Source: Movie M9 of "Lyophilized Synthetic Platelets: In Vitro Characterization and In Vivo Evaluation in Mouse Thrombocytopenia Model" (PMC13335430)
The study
The authors make freeze-dried liposomal nanoparticles (Lyo-SP) carrying three peptides meant to mimic platelet adhesion and aggregation, and test them in human plasma, in human blood and in mice with low platelet counts.

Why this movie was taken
It is the healthy whole blood reference, without Lyo-SP, for comparison with platelet-depleted blood with and without Lyo-SP. Human blood was reconstituted to about 40% hematocrit and about 200,000 platelets per µL, and flowed through a collagen-coated BioFlux microfluidic channel with soluble von Willebrand factor, at 60 dyn/cm². Platelets are labelled with Calcein AM (green); red blood cells are not deliberately labelled. Single panel, fluorescence microscopy. Runs of this assay last 10 min; the frame interval, scale and flow direction in the image are not given.

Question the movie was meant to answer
How does the platelet signal on the collagen-coated channel surface behave over time when healthy whole blood flows over it?

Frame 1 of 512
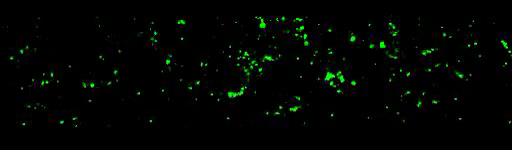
Healthy platelets are meeting exposed collagen in a stripped-down model of a cut vessel wall, with no endothelium to inhibit them. Calcein marks platelets with active esterases and intact membranes; the red cells, about 40% of the blood volume, go unseen, but in other flow studies they push platelets toward the wall (PMC8539585). At the planned 60 dyn/cm², free platelets should pass too quickly for collagen receptors alone to catch them. From other work, von Willebrand factor on collagen snags platelet GPIb; the slowed platelets then engage GPVI and α2β1 (PMC6600290), activate, release ADP and thromboxane, and recruit neighbours through αIIbβ3 and fibrinogen or VWF. The movie tests how far normal blood carries this sequence, as the reference for platelet-poor blood.

Small points, probably single platelets or pairs, are scattered along the channel, and several larger, brighter patches suggest platelets gathering on one another or on neighbouring collagen fibres. Nearly all are round rather than drawn out along the channel, so the blood may be moving slowly at this instant, and many points could be resting near the wall rather than captured. Most of the surface is bare. One frame cannot separate firm adhesion from loose contact, nor show whether the clusters formed here or arrived preformed.

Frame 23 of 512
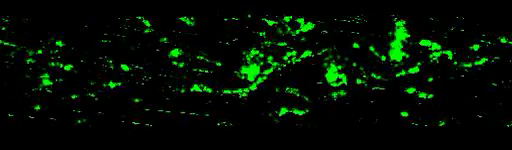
Platelets are moving from scattered capture to aggregation at favoured sites, while most of the collagen between them stays bare. Flow takes hold at once: within two frames the round points give way to dashed tracks along the channel, and most of the first points, with one bright clump beside the future column, are gone. They were probably loose and were swept off as shear rose. Clusters that remain gain platelets: a broken column of small clumps fills in and fuses into one mass, mostly in the first two thirds of the interval. Newcomers there probably bind activated platelets, through αIIbβ3 bridged by fibrinogen or VWF, with released ADP and thromboxane reinforcing recruitment. Primary capture continues too: adherent signal rises from about 2% to 7% of the channel, and about a third of the new signal is not joined to earlier clusters. Elsewhere platelets line up into a lengthening curved strand, as expected if they are decorating a collagen fibre, though the collagen itself is unseen.

Regular repeats within a track may be one cell sampled several times, so tracks are not counts of platelets, nor can they establish rolling.

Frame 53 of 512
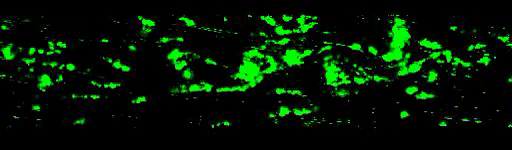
Platelet-on-platelet growth now outpaces capture on bare collagen: about nine tenths of the new signal joins aggregates already present, and adherent signal reaches about 12% of the channel. The beaded part of the curved strand merges with the central mass early in the interval, and loose platelets just beyond it become a compact aggregate, mostly by the middle. The tall column holds its place and extends from its base toward a neighbouring chain. New sites still form: a clump appears at the channel's left end within a single frame about two thirds of the way through and then enlarges, which suggests a small group of platelets arriving together.

Activated αIIbβ3 probably cross-links these platelets, and actomyosin contraction may draw them together, but compaction cannot be separated from recruitment here. Signal in the largest masses is saturated, so their thickness is unreadable. The platelet-poor hollow within the central mass persists, perhaps over poor collagen.

Long oblique tracks cross the aggregates and vanish. Those platelets were not captured, but whether they touched the aggregates or passed above them cannot be told from this view. Collagen may have seeded the strand, but aggregation now shapes it more than the earlier fibre-decoration reading implied.

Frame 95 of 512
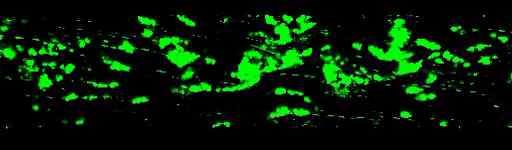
Anchored aggregates are growing in sudden steps as well as by gradual infilling, while most of the surrounding collagen stays open. Left of the central mass, platelets in a hooked cluster keep an internal gap through about two thirds of the interval. The gap then fills within a single frame, as a streak leads into the cluster from the left, leaving a solid wedge. An isolated site further left enlarges just as abruptly, again with a streak arriving from the left. Both look like small groups of platelets being caught, probably by activated αIIbβ3, and both point to flow from left to right. A bar of platelets above the wedge also thickens in one frame. The wedge touches the clump beneath it for only about one frame, too briefly to show contraction.

Not every arrival sticks: a bright streak reaches the tall column's left side and is gone one frame later. A few frames afterwards, a neighbouring clump and the column's base become joined in a single step, making a branched mass. Adherent signal rises from about 12% to 16% of the channel. Platelet tracks continue throughout, so supply persists while stable capture remains selective.

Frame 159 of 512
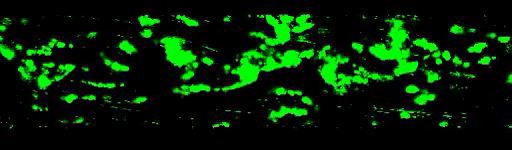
Platelet aggregates are now growing mainly by bridging and infilling, and losses begin to offset gains: adherent signal rises only from about 16% to 18% of the channel. Early in the interval the solid wedge extends upward and joins the bar of platelets above it, enclosing a gap that closes by a little past the middle. Between the central mass and the tall column, loose platelets above one aggregate gather onto it, curving it around a hollow that stays open. Its fuzzy lower skirt becomes denser and narrower, while the chain at its side fills in toward the column's base. Activated αIIbβ3 probably makes these links, and contraction may tighten the skirt, though loss of weakly held platelets would also shrink it.

Detachment is plain at one site: between the left-end clusters and the wedge, most of a small chain of clumps vanishes between two frames just past the middle, leaving a faint, flickering remnant shifted slightly downstream. Its hold was evidently weaker than the flow. The tall column's left arm thickens while its top becomes thinner and patchier, consistent with shedding or rearrangement.

Passing platelet signal is about a quarter lower than in the previous interval, but tracks still cross open surface, so limited supply alone does not explain the bare areas.

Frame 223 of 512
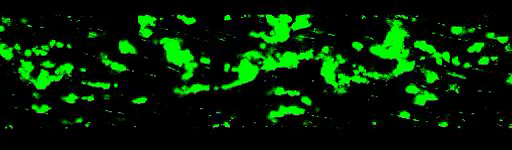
Platelets at the channel's left end are linking separate clumps into a branched aggregate, while most established masses hold their positions and total adherent signal rises only slightly, to about 19% of the channel. Near mid-interval the right arm becomes continuous with the central clump. At about the same time a thin, faint bridge of platelets reaches from the left lobe; it comes and goes and remains the weaker of the two links. The centre then extends toward a short bar of platelets, with only intermittent contact. These junctions probably form where activated αIIbβ3 binds fibrinogen or VWF on incoming platelets, though rearrangement of platelets already there may contribute.

Just below, one small clump and a few specks gain a second clump early on; near mid-interval the two fuse in a sudden step and then hold, consistent with capture of several platelets or a small preformed clump.

Elsewhere, the tall column's shaft and left arm merge into a smoother mass, and the wedge reconnects late with the clump beneath it. Platelets still stream past bare collagen at a steady rate within this interval, although the passing signal is about a third lower than during the early growth.

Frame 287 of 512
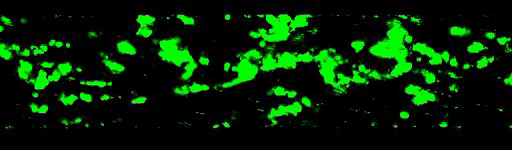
Platelet aggregates are now mostly remodelling in place. The main masses keep their footholds, and gains are nearly balanced by losses, so adherent signal rises by only about half a percent of the channel. On the tall column, platelets add a side lobe early in the interval. It persists, then narrows at its neck over the second half and ends as a rounded knob barely attached to the shaft. Meanwhile a small gap where the left arm meets the shaft shrinks intermittently and is closed by the end. Local infilling explains that closure. Rounding of the lobe fits actomyosin contraction through αIIbβ3, but shear or loss of loosely held platelets could also thin the neck.

The strand running left from the column's base becomes thinner and more beaded. At the channel's left end, the faint bridge to the left lobe is lost before mid-interval and the lobe stays apart, whereas the centre and right arm remain joined through narrow seams as each part becomes more compact. The weaker link failed and the denser one held. Two clumps below the column, however, merge and hold. Platelet tracks vary without a clear decline, so falling supply is not the evident cause of slower growth.

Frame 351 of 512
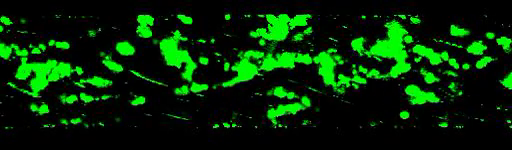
Platelets have resumed growth, most visibly at the channel's left end, where separate lumps become one broad aggregate. In the first half, changes there are small. Around the middle, the left lobe sends a stalk to the chain above it and the central lobe reaches a small clump beneath. Then the right arm swells, platelets fill the space up to the short bar within a few frames, and later they bridge from the centre to the left lobe, which had stood apart, again within a few frames. The footprint expands while its parts hold position, so contraction alone cannot explain the joining. New platelets, or small preformed clumps, are probably lodging in the narrow gaps, where activated αIIbβ3 lies on both sides and released ADP and thromboxane may linger. Slits inside the mass suggest incomplete packing.

Just beside it, a thin platelet bar thickens into a spindle. The left-end aggregate supplies only about a third of the net gain; adherent signal rises along the whole channel, from about 20% to 22% of its area. Passing platelet signal also rises modestly, so renewed supply may contribute. The slowing I inferred earlier was a pause, and established sites can still grow in bursts.

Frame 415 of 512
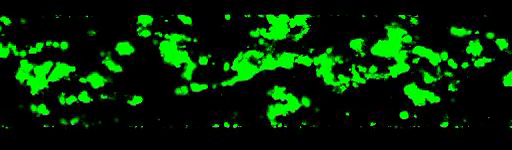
Platelet aggregates keep growing for the first half of this interval, then flow appears to fail and growth gives way to slight shrinkage. At the left end, a small neighbouring clump joins the broad aggregate by mid-interval and stays attached, and the spindle beside it fills out into a rounded clump. Below the central mass, two clumps fuse about a third of the way through and hold. New platelets binding activated αIIbβ3 probably make these additions. The slit in the left aggregate stays open and becomes straighter, so its halves touch without fully knitting.

Just past the middle, passing platelet signal drops, to about a quarter of its former level in the last third. The few remaining specks are mostly round instead of drawn out, which points to slowed flow, not merely fewer platelets.

With that change, adherent signal falls from about 23% to 22% of the channel, mostly at aggregate rims; the aggregate between the central mass and the tall column becomes thinner and patchier, and the hollow in the central mass becomes clearer. In other work, collagen-bound platelet aggregates contract after flow stops (PMC9192180), so contraction is one explanation; loss of loose rim platelets is another. Most aggregates hold their footholds, but with little flow this is a weak test of attachment.

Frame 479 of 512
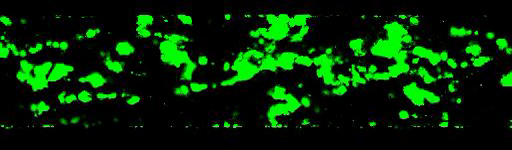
Platelet aggregates have largely settled: with flow apparently near a standstill, the big masses hold their footprints and change is mostly confined to loose sites. Above and to the right of the left-end aggregate, a faint, flickering platelet spot steps up in brightness about a third of the way through and becomes a compact clump, while a fainter neighbour appears and persists. Below, a few flickering specks beside a chain of clumps become a ragged bar early on, then a more continuous one. Between the central mass and the aggregate above it, another diffuse patch gathers into a steadier clump. At the first two sites the flicker dies away as the signal rises. Loosely tethered platelets coming to rest against the surface as drag disappears would look like this; a last few slow platelets being captured is also possible, and the two are not separable here.

The slit in the left aggregate stays open while its lower corner rounds off, which fits contraction or loss of loose edge platelets. Near the tall column's base, the strand becomes more continuous, partly offsetting its earlier thinning.

With so little passing traffic and so little force, slow growth does not prove that the aggregates have reached a limit, and persistence says little about attachment strength.

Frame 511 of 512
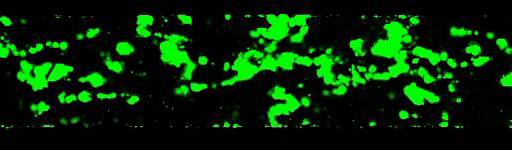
Platelet aggregates have stopped changing visibly. The large masses keep their outlines, the slit in the left-end aggregate stays open, and narrow joints still separate blocks of the central strand, so touching platelets have not fully knitted together. Even a lone platelet-sized spot beside the strand stays put, only flickering. No platelet tracks appear, so the lack of growth fits a lack of flow and new platelets at least as well as passivated aggregate surfaces. Retained calcein argues against widespread membrane rupture, though saturation could hide modest dye loss.

If flow has stopped, little force is testing these bonds now. The stronger evidence for firm attachment is earlier, when footholds survived while platelets streamed past, even though at least one chain of clumps was lost then.

Overall, normal blood built patchy, anchored aggregates by early capture, then platelet-on-platelet growth, sudden additions, bridging and local remodelling, leaving about three quarters of the viewed channel bare. This is the reference pattern for platelet-poor blood; this movie alone cannot show what Lyo-SP restores.

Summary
Platelets in normal blood cover exposed collagen by capture, then by building on one another. From other work, collagen-bound VWF snags GPIb at high shear, collagen receptors then activate the platelets (PMC6600290), and αIIbβ3 links them with help from ADP and thromboxane; the movie shows only the calcein-labelled platelets, not these molecules. At frame 1 scattered round points were present, and most vanished within two frames as streaming began. Between frames 1 and 95, adherent signal rose to about 16% of the channel, partly in sudden steps as small groups arrived, apparently flowing left to right. From 95 to 223, growth came mainly from bridging and infilling, with at least one chain detaching near 131. From 223 to 287 gains and losses nearly balanced, at 19–20%. From 287 to about 380 growth resumed along the whole channel, to about 23%. Passing platelets fell sharply from about frame 385 and the remaining specks became round, so flow probably failed; adherent signal dipped by about 1%, then crept back as loose, flickering sites became steady. By 511 visible change had stopped. Frame times are not given; if the movie spans one 10-minute run, frame 95 is near 2 minutes and frame 385 near 7.5.

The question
Adherent platelet signal rises steeply early, slows from about frame 95, pauses, then rises again until passing platelets disappear. The pattern is patchy, anchored aggregates, with about three quarters of the channel still open. The movie answers this clearly for coverage: compare frames 1 and 95 for the rise, 95 and 223 for bridging, 287 and 380 for renewed growth, and 380 and 415 for the dip. It does not show a plateau under flow, because coverage was still climbing when flow appeared to fail; the final steady level near 23% is not a measured limit. Saturation hides aggregate thickness, so area is readable but platelet number is not, and passing tracks add transient signal. This single reference run cannot show what Lyo-SP changes.

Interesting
First, large masses keep growing while nearby collagen stays bare, even with platelets streaming past (frames 95 and 223). Patchy collagen or VWF could set the sites, and activated platelets could then outcompete bare surface. The pattern is clear, its cause uncertain. Image labelled collagen and VWF beforehand, and repeat with P2Y12 or αIIbβ3 blockade.

Second, some growth is abrupt. Sites enlarged within one frame as streaks arrived (77 and 82), while another streak reached the tall column and was gone a frame later. At the left end a faint bridge to one lobe formed near 190, failed near 250 and was replaced by a dense one near 346, yet a slit persisted to 511. Small preformed groups may contribute, and thin junctions may be weak. I am confident of the steps, less of preformed groups, and contraction is untested. Use faster imaging, blebbistatin, and P-selectin and fibrin labels.

Third, loss of flow coincided with rim shrinkage, then with flickering sites becoming steady. Contraction after flow stops is known elsewhere (PMC9192180), and loose platelets may settle as drag disappears; confidence in either here is low. Log flow and inlet platelet count, then restore flow with fresh, differently labelled platelets and raise shear to test both growth and attachment.

